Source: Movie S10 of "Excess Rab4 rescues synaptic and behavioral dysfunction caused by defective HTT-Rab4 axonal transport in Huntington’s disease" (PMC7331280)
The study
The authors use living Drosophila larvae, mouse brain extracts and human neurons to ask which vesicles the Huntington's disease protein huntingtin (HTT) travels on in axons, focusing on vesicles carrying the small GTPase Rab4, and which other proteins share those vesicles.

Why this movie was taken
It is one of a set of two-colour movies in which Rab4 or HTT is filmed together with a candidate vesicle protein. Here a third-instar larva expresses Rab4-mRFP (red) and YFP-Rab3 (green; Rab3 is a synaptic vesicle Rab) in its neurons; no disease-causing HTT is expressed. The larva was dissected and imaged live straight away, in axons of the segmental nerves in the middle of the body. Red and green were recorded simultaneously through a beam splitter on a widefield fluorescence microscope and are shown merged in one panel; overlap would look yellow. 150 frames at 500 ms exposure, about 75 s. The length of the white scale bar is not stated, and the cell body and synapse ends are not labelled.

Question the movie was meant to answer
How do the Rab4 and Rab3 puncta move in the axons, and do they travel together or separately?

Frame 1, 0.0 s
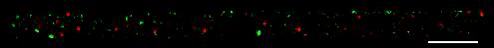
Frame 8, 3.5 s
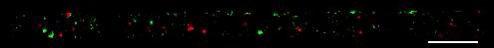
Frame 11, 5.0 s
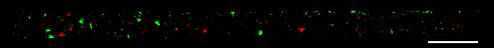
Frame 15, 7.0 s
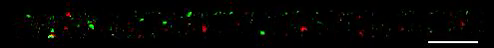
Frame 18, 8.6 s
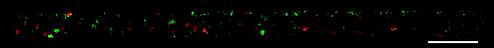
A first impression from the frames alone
A fixed Rab3 stopping site used repeatedly, possibly by successive membranes. Seen: Rab3 signal sits at nearly the same axial position at 0, 3.5, 5, 6, 13.6 and 17.1 s. The backward-running Rab3 punctum (18-28 s) then comes to rest there and stays until about 42 s. A Rab3 body leaves backward from there, and Rab3 is again seen at the spot at about 53, 55, 60, 62, 64, 68-72 s. The notes describe the run and the departure but not that the place was occupied before arrival and after departure. Inference: the axon may have a local dwell site, such as a microtubule end or gap, a tethering scaffold, a mitochondrion or a small en passant-like cluster, where cargo pauses and changes motors. A fixed fluorescent feature of the nerve edge with vesicles passing over it is the main alternative.

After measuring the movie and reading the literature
A parked Rab3 spot where one vesicle paused
A dim Rab3-channel spot sits at one place on the nerve edge throughout the movie and one brighter moving Rab3 body stopped there for about 13 seconds, so the apparent repeated use of the place is mostly the same parked spot seen again and again.

What fails first: repeated use of a stopping place is not shown. It needs several Rab3 bodies stopping at one place, above chance, in a resolved axon. Here 1 body clearly stopped, in 1 movie, with no other Rab3 movie to check; a random-placement test gives 0.24. Markers for microtubule ends, mitochondria or scaffolds are absent, so cause cannot be tested.

What is seen is a fixed spot. The green kymograph of the upper edge has a nearly unbroken line at x=352 from first frame to last. Outside the visit it exceeds threshold in 83% of frames, against 12% on average and at most 30% for control columns, and is the most occupied place on the edge. It is visible while the moving body is still 20 pixels away. The earlier and later visits in the stills are this one spot, flickering. The first reader named a constant feature in the mean Rab3 image as the result that would refute the idea; it is there.

One visit is also seen. A brighter body runs leftward, reaches the spot about frame 57, makes a short rightward excursion, returns and leaves after frame 82. That one body does all this is inferred, since a rightward track crosses at about the same time. During the stop the brightness is consistent with resident plus visitor. Yet the body leaves with half the light it brought and the resident gains none, which is unexplained; focus, compression or a swap could do it.

Other encounters speak against a general stopping place. One rightward track likely crosses 352 on a straight line (strong for a single line, not beyond the search as a whole), and one crosses the second fixed spot at 231 with about 1.9 frames delay. Movers also pause where no spot exists.

What the spot is made of remains open. Matched-brightness colour does not separate it from movers or speckle, and its fading equals that of the lower nerve, so I withdraw both as arguments against an optical or nonspecific feature. A parked vesicle or cluster remains likeliest, as inference.

The source paper's figure for this experiment, Figure 2b, shows stationary lines and moving tracks but marks no stop site; Figure 1 shows mean Rab4 pauses around 10 s, so the length is ordinary. Vesicles stopping where others already sit is published with a chance model (PMC3103415), and movers pausing at stalled RAB-3 vesicles is discussed in worm axons (PMC7873188). Only one fly example is left as new.

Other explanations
1. Dwell site reused by successive Rab3 membranes: ~8%. For: one long stop with a return. Against: earlier and later visits are the constant spot; only 1 body clearly stopped; a rightward line continues straight across 352 at about frame 68 (2-2.5 px/frame, both halves above the null 99.9% level, runner and spot masked), though the best of about 4000 lines searched (47.6) is no higher than the largest of 6000 null draws (48.1), so it is likely, not certain; movers also pause at 206, 253 and 375, where no fixed spot lies; random placement of 4 pauses gives a match with P=0.24 (post hoc).
2. Nonspecific edge fluorescence, dirt or a camera feature, with a coincidental stop: ~15% (raised). For: position fixed to 352.2±0.6 and not covarying with parked Rab4 spots; colour at matched brightness does not separate resident (R/G 0.75), speckle (0.85) and leaving mover (0.77; incoming n=2 only), so my earlier colour argument is withdrawn; fading to 0.72 (0.70 for the second spot) matches the lower nerve (0.69), so fading could be bleaching or display scaling. Against: several pixels wide; axially localised.
3. Exchange or label transfer at the spot: ~2%. For: the leaver is half as bright. Against: the resident gains nothing.

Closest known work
Nearest: PMC3103415 (opened in passages): synaptic vesicle protein and piccolo-bassoon transport vesicles in cultured neurons pause repeatedly, sequentially and simultaneously at the same sites, above simulated chance and preferentially when another vesicle is present. Same: a mover stopping at an occupied place. Differs: resolved single axons, many pauses, chance model.
PMC7873188 (opened in passages): GFP::RAB-3 in C. elegans pauses at recurring positions taken as microtubule ends; some hold a vesicle stalled all recording, and the authors note a mover may pause because of it. Same protein and arrangement; differs in organism and event number.
PMC6823667 and PMC7360120: seen in search only.
Left as new: one example in fly larval nerve, without a mechanism.

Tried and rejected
Repeated frames: none near-identical. Drift: the parked Rab4 punctum at 360 moved ~2.5 px while 352 did not; no consistent covariation. Colour and fading as proof of fluorescence: rerun with matched brightness and controls, and withdrawn. Second stop at x=231: reduced to a 1.9-frame delay. Automatic tracking of the faint rightward mover was captured by the runner and replaced by the masked line test; my first eye estimate of its line (frame 70, 3 px/frame) scored only 23.7, between the null 95% and 99% levels, and a second candidate pass (frame 36, 4 px/frame) failed on its right half (12.7), although a 5 px/frame line there scored 43.4. Not pursued: a Rab3 body reaching the parked Rab4 punctum at x=68 at frame 70, where its bright track ends.

